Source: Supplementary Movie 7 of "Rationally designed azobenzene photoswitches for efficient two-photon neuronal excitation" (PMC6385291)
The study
The authors design light-switchable azobenzene ligands that attach to an engineered glutamate receptor channel (GluK2-L439C, together called LiGluR). They test whether near-infrared two-photon light can control the channel in cultured cells, rat brain slices and living Caenorhabditis elegans.

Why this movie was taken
It is part of the test in living worms. Touch receptor neurons of lite-1 mutant worms express LiGluR tagged with mCherry and the calcium sensor GCaMP6s (brighter when calcium rises). The paper images the posterior pair (PLM), near the tail. The compound MAG2P_F-slow was injected into the body cavity with Concanavalin A, which limits receptor desensitisation, about 4 h before imaging. The movie shows GCaMP6s fluorescence excited at 488 nm, in one confocal plane; the display is false-coloured, apparently by intensity (no colour key is given). During the recording, 780 nm two-photon scans (meant to open the channel) and 514 nm scans (meant to close it) were each applied four times; their times are not marked in the sample frames. The imaging interval is 660 ms, but playback speed and any skipped frames are unsure. No scale bar is visible.

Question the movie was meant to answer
Does GCaMP6s fluorescence in the neuron change during the recording, and if so when, where and how repeatably?

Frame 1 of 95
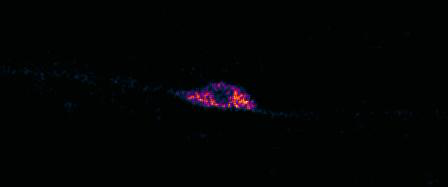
The cell is one of the worm's posterior touch receptor neurons, PLM: a spindle-shaped cell body that tapers at both ends into thin processes. PLM normally senses gentle touch to the tail through mechanically gated MEC-4 channels, and its activation promotes forward movement. Here LiGluR offers a second way in. MAG2P_F-slow should be tethered to the receptor's introduced cysteine. Two-photon light at 780 nm should bend its azobenzene so that its glutamate end docks and the channel opens, admitting sodium and some calcium. Depolarisation would probably add calcium through the cell's own voltage-gated channels. Light at 514 nm should straighten the switch and close the channel, leaving pumps and exchangers to clear the calcium. The lite-1 mutation removes a major native light response, so light-evoked signals are easier to attribute to LiGluR.

The neuron appears to be at its starting level, though one frame cannot prove it is resting. GCaMP6s signal is moderate and grainy in the cytoplasm around a dark, round centre, most likely the nucleus, from which the sensor seems largely excluded. The processes are barely detectable, probably because they hold little sensor volume in this plane. Brightness depends on sensor amount as well as calcium, so only change over time will report channel activity.

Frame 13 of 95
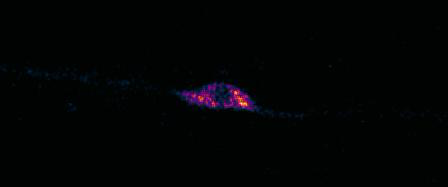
PLM holds a steady baseline, with calcium entry and removal apparently in balance. GCaMP6s signal in the cell body wavers from frame to frame without a sustained rise, and its slightly dimmer look now is within that flicker. The processes stay just as faint, so no calcium signal is detectable along them either.

This stretch would last about 8 s if no frames were skipped, and GCaMP6s generally responds fast enough to reveal a large calcium influx in that time. Most LiGluR channels are therefore probably closed, although a few open ones could be offset by calcium pumps. The 488 nm imaging light is not driving a progressive calcium rise, which gives later changes a usable reference.

The cytoplasm at either end of the nucleus remains brightest, probably because more sensor-filled cytoplasm lies there. The bright grains within it rearrange between frames, which fits photon noise better than local calcium hotspots.

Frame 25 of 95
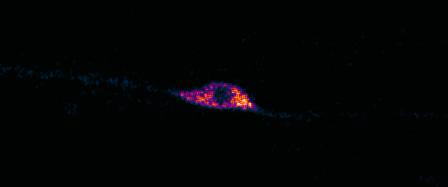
PLM's cytoplasmic calcium probably rises modestly here, then starts to fall. After staying near baseline, GCaMP6s brightens from frame 19 on both sides of the nucleus, and holds about a third above baseline over frames 21 to 24, roughly 2 s if no frames were skipped. By frame 25 the tapered end of the cell body has fallen about halfway back while the other end stays raised. The rise is many times larger than the earlier flicker.

A rise at both ends together fits calcium entering across the cell membrane better than one local source. The faint process at the tapered end brightens slightly with the cell body, so the change may not be confined there. No scan is labelled and the surrounding tissue stays dark, so nothing ties this rise to LiGluR being switched by 780 nm light. Spontaneous activity, a response to slight body movement, an effect of the 488 nm imaging light or a small focus shift are all possible. The nucleus stays dark, as expected if it holds little sensor.

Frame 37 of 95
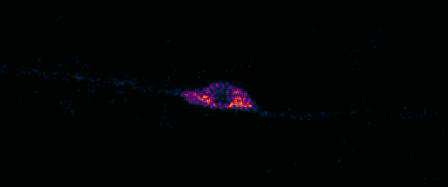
PLM's cytoplasmic calcium probably finishes settling here, with no second rise. The end of the cell body that stayed raised at frame 25 is back to baseline GCaMP6s signal by about frame 31. From then to frame 37 the two ends only trade small bright patches, within the earlier flicker. The cell body ends a few percent dimmer than it began, which bleaching or a small focus drift could explain.

The fall from frame 24 takes about 5 s if no frames were skipped. That is probably slower than GCaMP6s unbinding alone, so calcium pumps and exchangers are likely working against a shrinking influx. No 514 nm scan is labelled and the surrounding tissue stays evenly dark, so the neuron's own calcium clearance is a sufficient explanation. The return to baseline shows that the earlier rise was reversible, and if it was calcium, that this neuron can clear a modest load unaided. The processes are faint and back to their starting look.

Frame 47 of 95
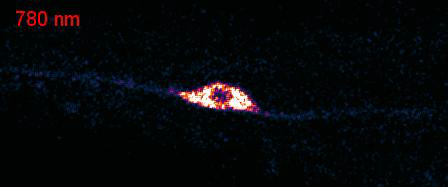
PLM stays at its calcium baseline through frame 46, with GCaMP6s only flickering, and is then struck by a 780 nm scan, labelled at frame 47. The two-photon light should bend the tethered MAG2P_F-slow and open LiGluR, starting an inflow of sodium and calcium.

GCaMP6s in the cytoplasm becomes about three and a half times brighter in a single step, about 0.66 s if no frames were skipped, equally at both ends of the cell body. That jump cannot yet be read as calcium alone. Tissue around the neuron brightens too, so the scan itself probably adds light to this frame, through two-photon excitation of the sensor and autofluorescence or through leakage into the detector. The image also turns grainier for its brightness, so a change in detection settings could contribute. The processes look clearer for perhaps the same reasons. A fast calcium rise may lie underneath, and GCaMP6s still elevated once the scan ends and the background darkens would be the real test.

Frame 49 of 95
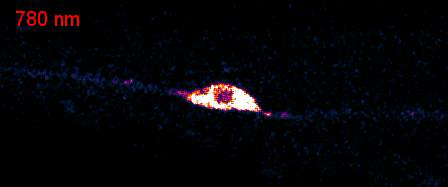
PLM's cytoplasmic calcium is now probably climbing while the 780 nm label stays on. GCaMP6s grows further at the blunter end of the cell body, by about a fifth from frame 47 to 48 and slightly more by frame 49, so that most of that end is saturated; the tapered end does not gain. Between frames 47 and 48 the surrounding tissue stays at the same brightness. Steady stray light would not produce that divergence, so the jump I held back from reading as calcium at frame 47 likely includes a real rise, though two-photon excitation of the sensor could still add some signal. The darker background at frame 49 is not further evidence, because the whole image darkens there, including its unlit margin.

The build-up fits LiGluR channels staying open, with calcium entry outpacing removal while GCaMP6s binds it over hundreds of milliseconds. Voltage-gated channels may contribute. Saturation hides the true peak.

The process brightens just beside the blunter end, suggesting that the rise reaches its base. The nuclear region also lightens slightly, perhaps from out-of-focus cytoplasm or a little nuclear sensor.

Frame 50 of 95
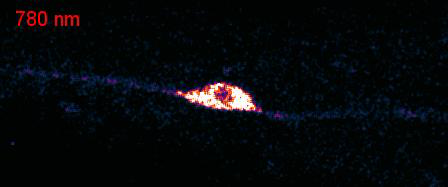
PLM's cytoplasmic calcium stays high, with no clear change in this single step, about 0.66 s if no frames were skipped. GCaMP6s remains near saturation on both sides of the nucleus; the blunter end dims slightly while the tapered end regains some signal. The whole image, including its unlit margin, returns to the brightness level it had before frame 49, so small shifts at either end need not be calcium.

Calcium entry through LiGluR may now be roughly matched by pumps and exchangers, with Concanavalin A limiting desensitisation. Saturation could hide a higher peak or an early decline, and the 780 nm label is still on, so this does not yet show that the rise outlasts the scan.

The process at the tapered end looks brighter at its base for the same image-wide reason, and the bright grain beside the blunter end breaks up within flicker. Farther out, scattered bright spots show no ordered movement, so no travelling calcium signal is detectable.

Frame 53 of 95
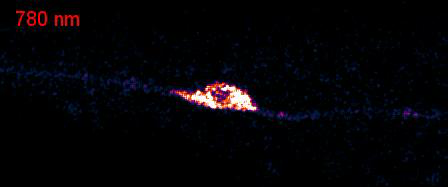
PLM's cytoplasmic calcium appears to hold at a high plateau. GCaMP6s gains at both ends to its fullest level of the scan so far at frame 51, then eases slightly at frame 52, about 1.3 s after frame 50 if none were skipped. Influx through LiGluR is probably still close to balancing removal, although saturation could hide a slow drift. The nuclear region brightens at frame 51 too, so some of that gain could be out-of-focus light or flicker.

At frame 53 the cell body, both processes and the surrounding tissue all darken together, but so does the unlit margin of the image, which falls below its level before any scan. That is a shift of the whole picture, not lost scan light or calcium clearance. The dim structures lose proportionally most, while much of the saturated cytoplasm survives, as a uniform subtraction would leave it. The neuron itself therefore gives no sign of closing channels here.

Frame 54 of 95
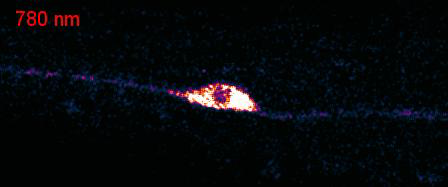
PLM's cytoplasmic calcium remains high, with no sign yet that clearance is overtaking entry. GCaMP6s returns close to its frame 52 level within one step, about 0.66 s if no frames were skipped, most fully at the blunter end of the cell body. The processes, the surrounding tissue and the unlit margin come back with it, so the dip at frame 53 was a passing shift of the whole image and this recovery is not a fresh calcium pulse.

Many LiGluR channels are probably still open, with influx holding against pumps and exchangers. The nucleus regains a sharper, rounder dark outline. The process at the tapered end also looks a little narrower than when the scan began, which suggests that the living worm is slowly shifting through the focal plane; such a shift could slowly change brightness at that end without any change in calcium. The processes' bright spots are scattered on both sides, with no ordered spread from the cell body.

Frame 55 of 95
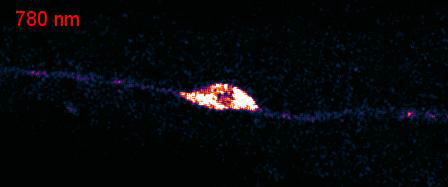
PLM's cytoplasmic calcium stays high, with no change beyond flicker in this single step. GCaMP6s remains near saturation on both sides of the nucleus while the 780 nm label is still on. The plateau has now lasted about 4 s since frame 49, if no frames were skipped. GluK2 normally desensitises within milliseconds of glutamate binding, so a sustained influx would fit Concanavalin A keeping the channels conducting, though slow calcium clearance or scan light could also prolong the signal.

The process base at the tapered end loses its bright grains, and the nucleus looks less sharply bounded. The cell body shifts slightly at the same time, so small worm movement or a focus change explains both better than calcium leaving that process. A brighter spot far along the opposite process is isolated, with no linked rise between it and the cell body. Whether calcium outlasts the scan remains untested.

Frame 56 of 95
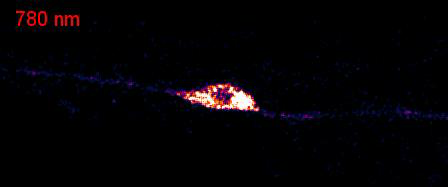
PLM's cytoplasmic calcium probably remains high, and the dimming of GCaMP6s in this single step is not good evidence of a fall. The cell body loses saturation mostly toward its tapered end and in the thin cytoplasm around the nucleus, while the cytoplasm at the blunter end stays almost as bright. Both processes and the surrounding tissue darken too, as does the unlit margin of the image, as at frame 53. A shift of the whole picture takes most from dim structures and least from saturated ones, which is the pattern here, so neither channel closure nor less scan light needs to be invoked.

For the same reason the nearly dark background does not show how much scan light the neuron was receiving. The cell body does stay well above its level before the scan, as at every frame since 47. The bright spot far along the process at the blunter end is still visible in about the same place, which suggests a fixed swelling holding more sensor rather than noise.

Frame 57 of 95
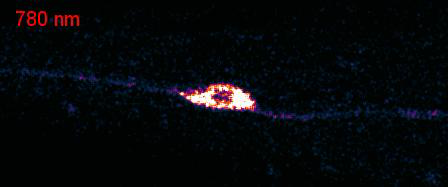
PLM's cytoplasmic calcium remains high. GCaMP6s returns to near saturation in one step, including at the tapered end and in the thin cytoplasm around the nucleus. The surrounding tissue, processes and unlit margin of the image recover at the same time, so this reverses the image-wide dip of frame 56 and need not mean a new burst of influx.

Set against frames 54 and 55, which share the same image level, the cell body has barely changed; it is slightly below its fullest signal at frame 51, more so at the tapered end. That could be a slow drop in influx as some LiGluR channels desensitise, bleaching, or the cell moving through the focal plane. The high signal has lasted about 5 s since frame 49, if no frames were skipped, consistent with many channels staying open. The nucleus remains dark against the filled cytoplasm, and no calcium signal spreads along the processes.

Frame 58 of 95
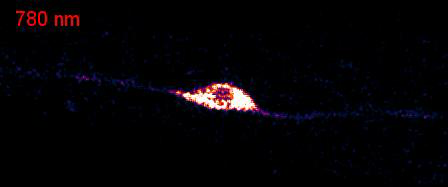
PLM's cytoplasmic calcium stays high, with no change in the cell body beyond flicker. GCaMP6s remains near saturation across most of the cytoplasm, including toward the tapered end. The surrounding tissue and the processes darken clearly, but the unlit margin of the image darkens with them, as at frames 53 and 56, so this is again a shift of the whole picture and does not separate the neuron's signal from scan light. Because saturated cytoplasm is little affected by such a shift, the cell body's steady brightness could also hide a small loss or gain.

Influx through LiGluR is probably still matching removal, although the 780 nm label remains on, so persistence after the scan is untested. The nucleus looks smaller and less regular, which small movement or a focus change explains better than calcium. The processes fade along their length rather than near the cell body alone, so nothing suggests calcium spreading outward.

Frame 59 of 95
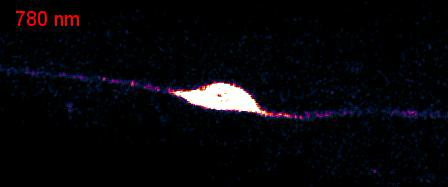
PLM's cell body brightens abruptly, either because calcium surges again on top of the plateau or because extra 780 nm light falls on the cell body and excites the sensor directly. In one step, about 0.66 s if no frames were skipped, GCaMP6s saturates nearly the whole cell body and almost erases the dark nucleus. The bases of both processes also brighten several-fold, most strongly beside the blunter end. Farther out, however, the processes are no brighter than at frame 57, and the surrounding tissue shows only faint speckle, so the change is centred on the cell body.

If calcium is rising, more LiGluR channels may have opened, with depolarisation recruiting voltage-gated calcium channels. That would be expected to involve the processes too, and their distant parts do not join in. The filling of the nucleus, which normally holds little signal, also fits added excitation or out-of-focus glare better than a cytoplasmic calcium rise. Whether the new level lasts will help separate calcium from scan light.

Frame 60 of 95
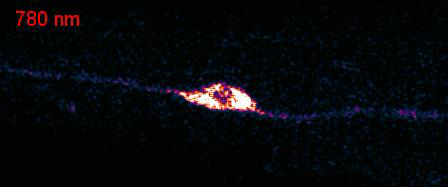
PLM falls back from frame 59's surge to its earlier plateau, so that surge was probably brief extra excitation of the sensor in and around the cell body, or a focus change, rather than a second calcium wave. In one step, about 0.66 s if no frames were skipped, GCaMP6s loses saturation around the nucleus and toward the tapered end, and the process bases fade by a half or more. GCaMP6s usually releases calcium over about a second or more, so clearance alone would struggle to dim the cell body this completely this fast.

The dark nucleus reappears at once, which suggests that its filling was optical. The more distant processes keep the same brightness as during the surge, so the added signal was local to the cell body and its immediate surroundings. General leakage of scan light would not be so local; direct two-photon excitation of the sensor there could be.

Much of the cytoplasm is still saturated, far above the level before frame 47, so calcium probably remains high with some LiGluR channels open. The 780 nm label is still on, and one step cannot show whether clearance has started.

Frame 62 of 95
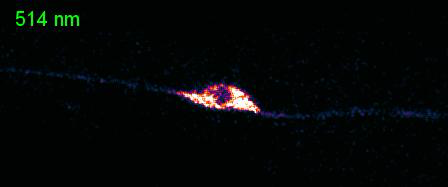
PLM's cytoplasmic calcium outlasts the 780 nm scan, which is the test the plateau had been waiting for. The 780 nm label persists through frame 61; at frame 62 it switches to 514 nm and the surrounding tissue loses most of its speckle, so the scan's added light has gone. Yet each end of the cell body loses less than a tenth of its displayed signal in that step. GCaMP6s stays saturated across part of the cytoplasm, at roughly three times its level before frame 47. Direct 514 nm excitation of the sensor and changed detection settings could add some signal, and saturation hides part of any loss, but a real calcium rise now looks much more likely than scan light alone.

The nucleus darkens most and its outline becomes rounder, as expected when scan light and out-of-focus glare are removed. The processes look thinner and cleaner, so the cell has probably also moved further into focus. The 514 nm light should straighten MAG2P_F-slow and close LiGluR, but calcium already inside must still be pumped out and released by GCaMP6s, which takes time. One frame at 514 nm therefore cannot show whether clearance has begun; a continued fall would.

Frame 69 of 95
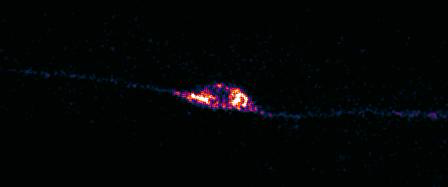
PLM's cytoplasmic calcium is now being cleared, the continued fall that frame 62 could not show. GCaMP6s stays high through frame 66, then drops by about two fifths at both ends of the cell body by frame 69, about 2 s if no frames were skipped. The thin cytoplasm around the nucleus and the outer tips fade most, leaving two bright pools at either end of the nucleus, where there is probably more sensor-filled cytoplasm. The 514 nm label is on through frame 68 and the surrounding tissue stays evenly dark, so lost scan light cannot explain the fall. The likely cause is 514 nm light straightening MAG2P_F-slow and closing LiGluR, so that pumps and exchangers outpace influx; desensitisation could contribute, and saturation may hide an earlier start.

Just before the fall, at frames 65 and 66, the process at the tapered end roughly triples in brightness along its visible length, with bright beads at the same sites in both frames, and the tapered end of the cell body brightens with it. The opposite process and the background do not change, and the process is no sharper than after the flash, so a brief, local calcium rise in that process is plausible, perhaps a burst of activity. It is gone by frame 67. Both regions brighten within one step, so no direction of spread can be resolved, and slight movement into focus remains possible.

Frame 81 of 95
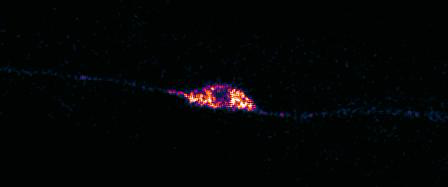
PLM's calcium decline ends early here, and the neuron settles at a steady level with no rebound after the 514 nm label disappears. GCaMP6s falls only a little further after frame 69: the pool toward the tapered end breaks into separate grains by frame 71, the other dims by about frame 74, and from then to frame 81 the cell body only fluctuates by a few percent. A balance of calcium entry and removal is the simplest reading, with most LiGluR channels closed. MAG-type switches are stable when straight, and related ones relax only over many minutes (PMC4735401), so the 514 nm scan rather than dark relaxation probably closed them, and 488 nm imaging does not reopen enough to raise calcium.

The level reached is not the starting one. The cell body still looks nearly twice as bright as before frame 47. Some calcium may remain elevated, but the image has also been grainier for its brightness ever since the scan began, which suggests changed detection settings, so complete recovery can be neither shown nor excluded. The processes now appear as thin, continuous, steady lines, sharper than before the scan, so the cell also sits differently in the focal plane. That weakens the comparison further.

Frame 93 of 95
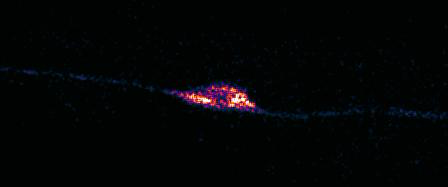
PLM holds the level it settled at after the 514 nm light, with no sustained rise or further fall. GCaMP6s in the cell body stays within a few percent for about 8 s if no frames were skipped. It brightens slightly at frames 89 to 91, mainly at the blunter end, and eases by frame 93. No scan is labelled then, so flicker, a small focus change or a weak spontaneous calcium fluctuation could explain it. The nucleus also loses its clear outline by frame 93, which favours some focus shift or worm movement.

Most LiGluR channels therefore probably remain closed, with straightened MAG2P_F-slow stable under 488 nm imaging and calcium entry matched by removal. The cell body is still nearly twice as bright as before the 780 nm scan. A calcium load still being cleared should drift downward over this time, and it does not, so a changed recording setting or focal position, or a new steady calcium level, are better explanations than slow clearance. Bleaching has not visibly drained the sensor signal, so it probably contributed little to the earlier decline. The processes stay thin and steady, with no spreading signal.

Only one labelled 780 nm and 514 nm cycle has been seen, so repeatability is not established here.

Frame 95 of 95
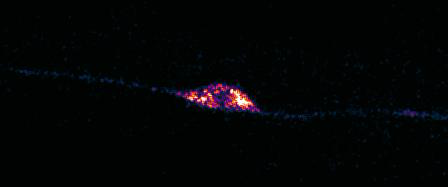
PLM ends the recording at its settled post-scan level, with no detectable new influx. Over about 1.3 s, if no frames were skipped, GCaMP6s in the cell body changes only within flicker: the blunter end gains very slightly, while the pool toward the tapered end gathers and then breaks up again. The ends do not rise together as they did when the 780 nm scan began, so nothing suggests channels reopening. The dark nucleus is clearer again at frame 94, which supports a focus shift behind its blurring at frame 93.

A faint spot far along the process at the blunter end shows in about the same place at frames 94 and 95, where it also appeared during the 780 nm scan. It is probably a small fixed swelling holding more sensor; nothing links it to calcium changes in the cell body.

The neuron therefore shows one large rise and one clear fall, to a level still above the starting one on the display. Without a second labelled cycle or a no-compound control in this recording, neither repeatability nor dependence on MAG2P_F-slow is shown here.

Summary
PLM is a posterior touch neuron of the worm. In its cytoplasm GCaMP6s reports calcium, and LiGluR with tethered MAG2P_F-slow should make calcium entry switchable by light. Times assume 660 ms per frame with none skipped.

For about 30 s the neuron stayed near baseline, apart from a rise of about a third over frames 19–31 (peak 13–15 s). When the 780 nm label appeared at frame 47 (30 s), GCaMP6s brightened about three and a half times in one step, then rose further at the blunter end to a fullest level near frame 51. It stayed high to frame 61, sagging slightly toward the tapered end. The dips at frames 53 and 56 are shifts of the whole image, unlit margin included, not calcium. The one-frame surge at frame 59 is confined to the cell body and process bases and is probably extra excitation or focus. The signal outlasted the scan at frame 62 (40 s), when the label changed to 514 nm. It then fell by about two fifths over frames 66–69 (43–45 s), as expected if LiGluR closed and pumps and exchangers cleared calcium. From about frame 74 it stayed level to frame 95 (62 s), nearly twice as bright on the display as at the start.

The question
Partly answered. GCaMP6s fluorescence clearly changes: it rises at frame 47 through the cytoplasm on both sides of the nucleus, stays high through frame 66, and falls mostly by frame 69. The best evidence for calcium beyond scan light is that the cell body lost less than a tenth when the 780 nm scan ended at frame 62, then fell on its own against a steady, dark background. Frames 47–48, where the blunter end gained while the background did not, also help.

The size of the rise and the completeness of recovery are uncertain. From frame 47 to the end the image is grainier for its brightness, so detection settings probably changed, and the processes come into sharper focus. Either could make the neuron look brighter with no calcium left to clear. Saturation hides the peak.

Repeatability is not shown. I saw one labelled cycle (780 nm at frames 47–61, 514 nm at frames 62–68), although four scans of each kind are reported. The paper's companion recording with 405 nm light, apparently of the same neuron, also has one labelled cycle. There the signal rose under 405 nm but did not return to baseline after 514 nm, and it climbed again about 7 s after that label ended. Reversal by 514 nm is therefore not consistent across the two recordings, and without a no-compound control the compound's role is unproven.

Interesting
At frames 65–66 the process at the tapered end tripled in brightness for about 1.3 s, with the tapered end of the cell body, while the opposite process did not. Its width hardly changed, so I favour a local calcium event over focus, with moderate to low confidence. Why it comes under 514 nm light, when channels should be closing, is unclear. Faster imaging with LiGluR-mCherry as a calcium-insensitive reference would test it.

PLM brightened modestly around frame 21, before any labelled scan, and the 405 nm recording shows a smaller unlabelled rise at about the same time. This could be spontaneous activity, a response to slight movement or to imaging light, or focus drift. My confidence is low. Worms without compound, or lacking MEC-4, would help separate these.

A spot far along the process at the blunter end stays in the same place throughout, even faintly before the scan. I am confident that it is a fixed structure, perhaps a varicosity or mitochondrion-rich swelling, but not that its calcium changes. Z-stacks with a mitochondrial label would test this.

